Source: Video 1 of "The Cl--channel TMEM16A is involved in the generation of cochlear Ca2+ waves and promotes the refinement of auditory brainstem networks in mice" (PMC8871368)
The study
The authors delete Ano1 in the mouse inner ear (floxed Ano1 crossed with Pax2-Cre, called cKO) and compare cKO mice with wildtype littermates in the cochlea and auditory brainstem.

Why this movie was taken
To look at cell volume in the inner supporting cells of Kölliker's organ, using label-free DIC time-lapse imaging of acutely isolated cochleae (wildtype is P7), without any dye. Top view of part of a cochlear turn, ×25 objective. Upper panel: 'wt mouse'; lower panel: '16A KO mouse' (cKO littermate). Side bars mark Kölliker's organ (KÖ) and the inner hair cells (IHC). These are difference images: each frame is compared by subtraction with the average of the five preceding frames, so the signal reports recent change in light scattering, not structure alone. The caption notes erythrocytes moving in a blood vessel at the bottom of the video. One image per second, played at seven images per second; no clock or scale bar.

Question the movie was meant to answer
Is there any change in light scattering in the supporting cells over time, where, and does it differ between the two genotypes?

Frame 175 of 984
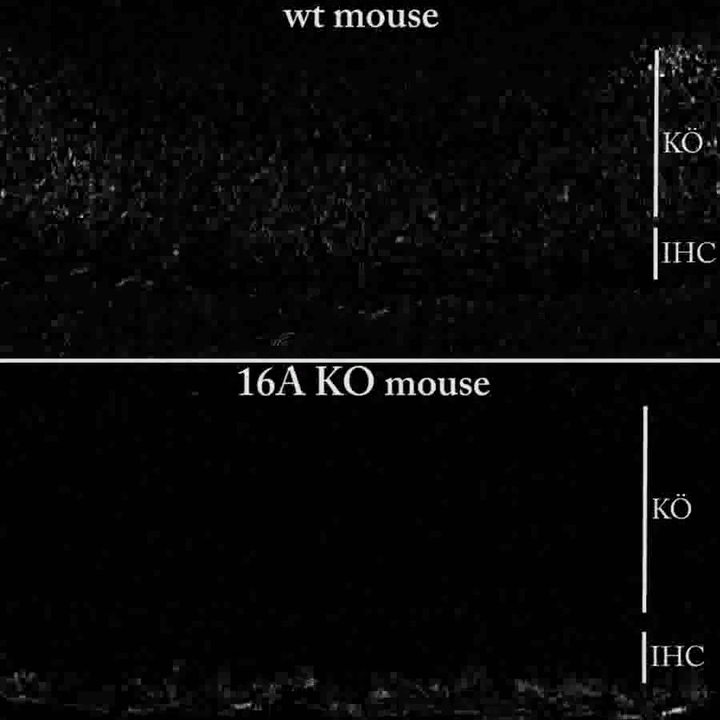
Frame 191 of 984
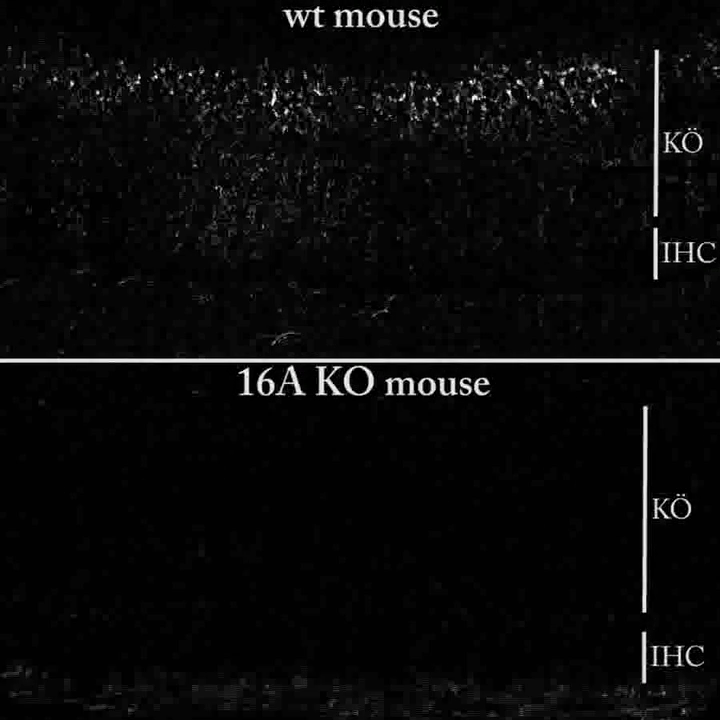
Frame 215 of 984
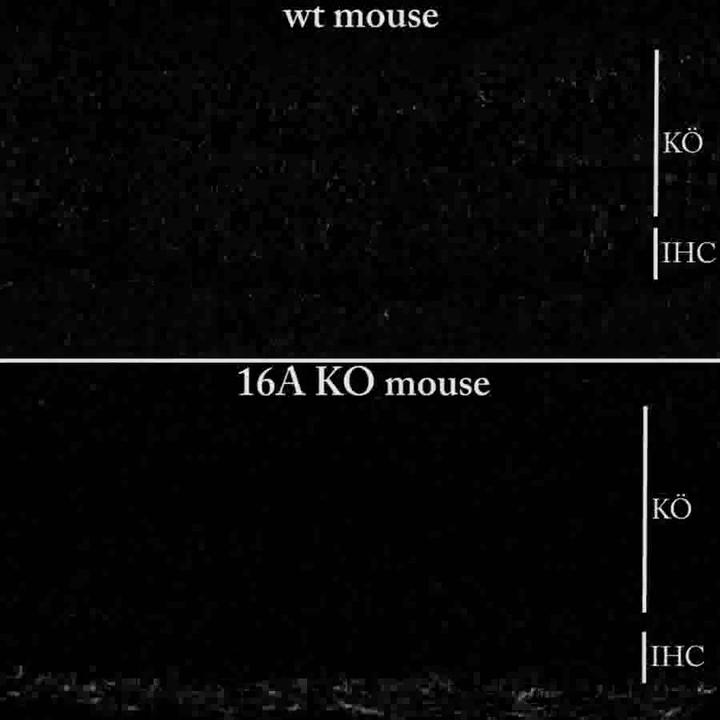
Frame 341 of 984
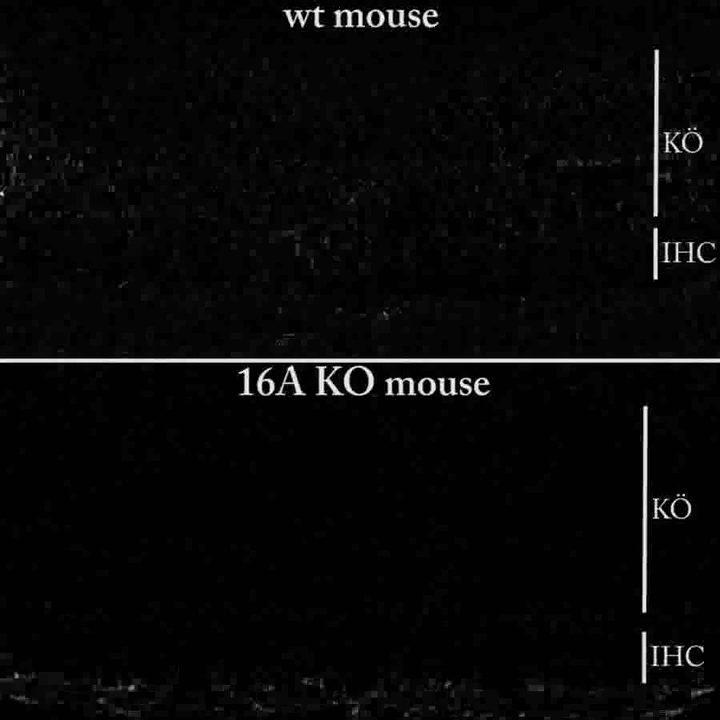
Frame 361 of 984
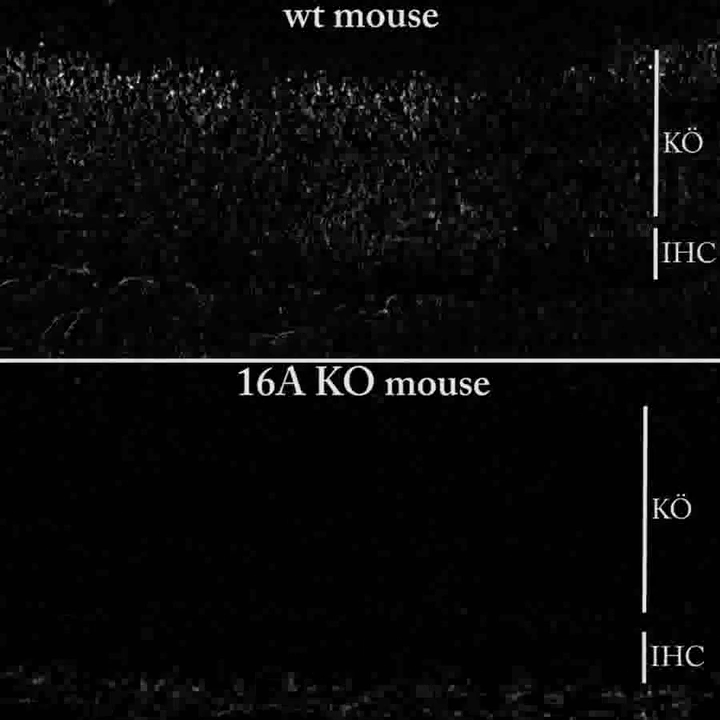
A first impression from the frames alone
The far margin seems to light up repeatedly at the same few sites before or while its band forms. Seen: the margin often appears as separate compact groups rather than a continuous band. A group about three tenths along appears at 85, 371, 617 and 841. One about two thirds along appears at both 617 and 841. A near-middle group is prominent at 51-57, 85, 371, 495 and 505. Inference: fixed groups of cells may release ATP more readily or respond more strongly. The notes concluded that no single fixed site starts everything, but several preferred sites remain possible. Positions are by eye, and sites with strong standing DIC contrast would look like hot spots.

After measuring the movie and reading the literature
No proven fixed starting sites at far margin
In one young mouse cochlea the far edge of Kölliker's organ does flash in separate small patches, but across about 11 episodes their starting places are not reliably more clustered than chance, so fixed trigger sites are not shown and a weak preference cannot be ruled out.

What could not be tested comes first. Nothing in this movie measures ATP, no plain DIC image is available to correct for contrast, and there is no second DIC recording. All counts come from one wildtype preparation and 11 activity episodes.

Before hearing, supporting cells of Kölliker's organ shrink in spontaneous waves, seen as changes in light scattering. The first reader saw the edge farthest from the inner hair cells flash as separate patches and suggested that the same patches return. The patches are real and absent from the one knockout shown. The cited coincidences are roughly right: 0.30-0.32 of the width in 4 of 4 cited frames, 0.65-0.67 in 2 of 2. The near-middle site wanders between 0.52 and 0.57.

These frames are a selection, and one frame can hold five patches. Across the movie, the onsets of 25-28 activations were not clustered, the named sites held no excess, and all stretches of margin joined about equally many episodes. These tests would nearly always catch strong site use, with 70% of onsets at three sites, but only about two in three to three in four times at 50%, and seldom at 30%.

Some measurements point the other way. Isolated bright peaks clustered weakly across episodes (p 0.006-0.05), and some clustering survived normalisation. Five of 11 episode leaders lay within 22 px of a named site, against 2.3 by chance (p 0.056), though the sites were picked from these data; with a wider tolerance it was 6 of 11 (p 0.14). The raw peak test also called hot spots in 25% of simulations with uneven gain alone, while the normalised test missed many true ones. Strong fixed sites are therefore unlikely; weak ones are undecided.

The margin peaked after the inner zone in 8 of 11 episodes, with it in 1 and before it in 2. This suggests, without proving, that many patches answer an arriving event. Standing contrast explains little by itself.

The paper shows a broken margin in Figure 1C at 6 s without comment and plots area and frequency only; supplements add no position map. The nearest known statement, that optical events occur at random locations along the organ, agrees. 'Hotspot' waves in a recent paper ignite a stripe on the hair cell side.

Verdict: patchiness seen; fixed sites not supported; ATP mechanism untested.

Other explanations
1. Cells at fixed sites release ATP more readily. For: 0.30-0.32 in 4 of 4 cited frames; weak raw clustering; 5 of 11 leaders near named sites, p 0.056. Against: onsets not clustered; leaders spread from 0.05 to 0.86; the margin peaked after the inner zone in 8 of 11 episodes, with it in 1 and before it in 2 (median 2.0 s; 1.4 s without the first episode, which is affected by display rescaling). The lag uses peaks, not first onset, and two episodes merge separate waves. ATP was not measured. About 7%.

2. Cells at fixed sites respond more strongly, or weakly favour initiation. For: clustering that mostly goes when divided by gain. Against: optical contrast would look the same. About 15%; not separable here.

3. Standing DIC contrast alone. For: bright texture near x 220 and 400-440 in frame 1. Against: correlation with mean event amplitude -0.04 to 0.19 and high-passed values under the 95% null. A check, with another measure, gave 0.18 with gain and 0.42 with mean signal. Frame 1 is only a proxy for a plain DIC image. Not sufficient alone.

4. Compression or display artefact. Against: absent in the cKO strip of the same file; patches span many blocks and images. Under 3%.

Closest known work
Nearest: PMC4156998 (opened at passages), a review stating that optical changes in Kölliker's organ occur at random locations along its length. Same signal; my result agrees; it does not single out the far margin. What is left as new: only a position count for the far margin in one recording, with a null or borderline answer.

PMC6077211 (passages): sources and directions of Ca2+ waves random; different signal, near the IHCs.
PMC10298803 (passages): stochastic ATP release from individual supporting cells; crenations also shown.
PMC13402436 (passages): 'hotspot' Ca2+ waves that ignite a stripe on the IHC side; a strong event, not shown in those passages to be a fixed place.
PMC7015667 (passages): maps and counts crenations; no repeat-position test in the passages read.
PMC11695946 (passages): in vivo, most waves lie within 15 um of the sensory cells, the opposite side.

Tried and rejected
Fixed territory boundaries: patch edges gather near x 445-463 and 313-320, but significance depended on threshold (p 0.017-0.25). Single-site scan: p 0.10. Standing contrast as the sole cause: weak correlation. Video 2 as a repeat: too few, too broad waves. Excluded: x above 640 (drawn bar and labels) and frames before 47 (display rescaling, static texture). Tests that could not be run: ATP release at the sites, normalisation by a plain DIC image, and a second DIC recording.

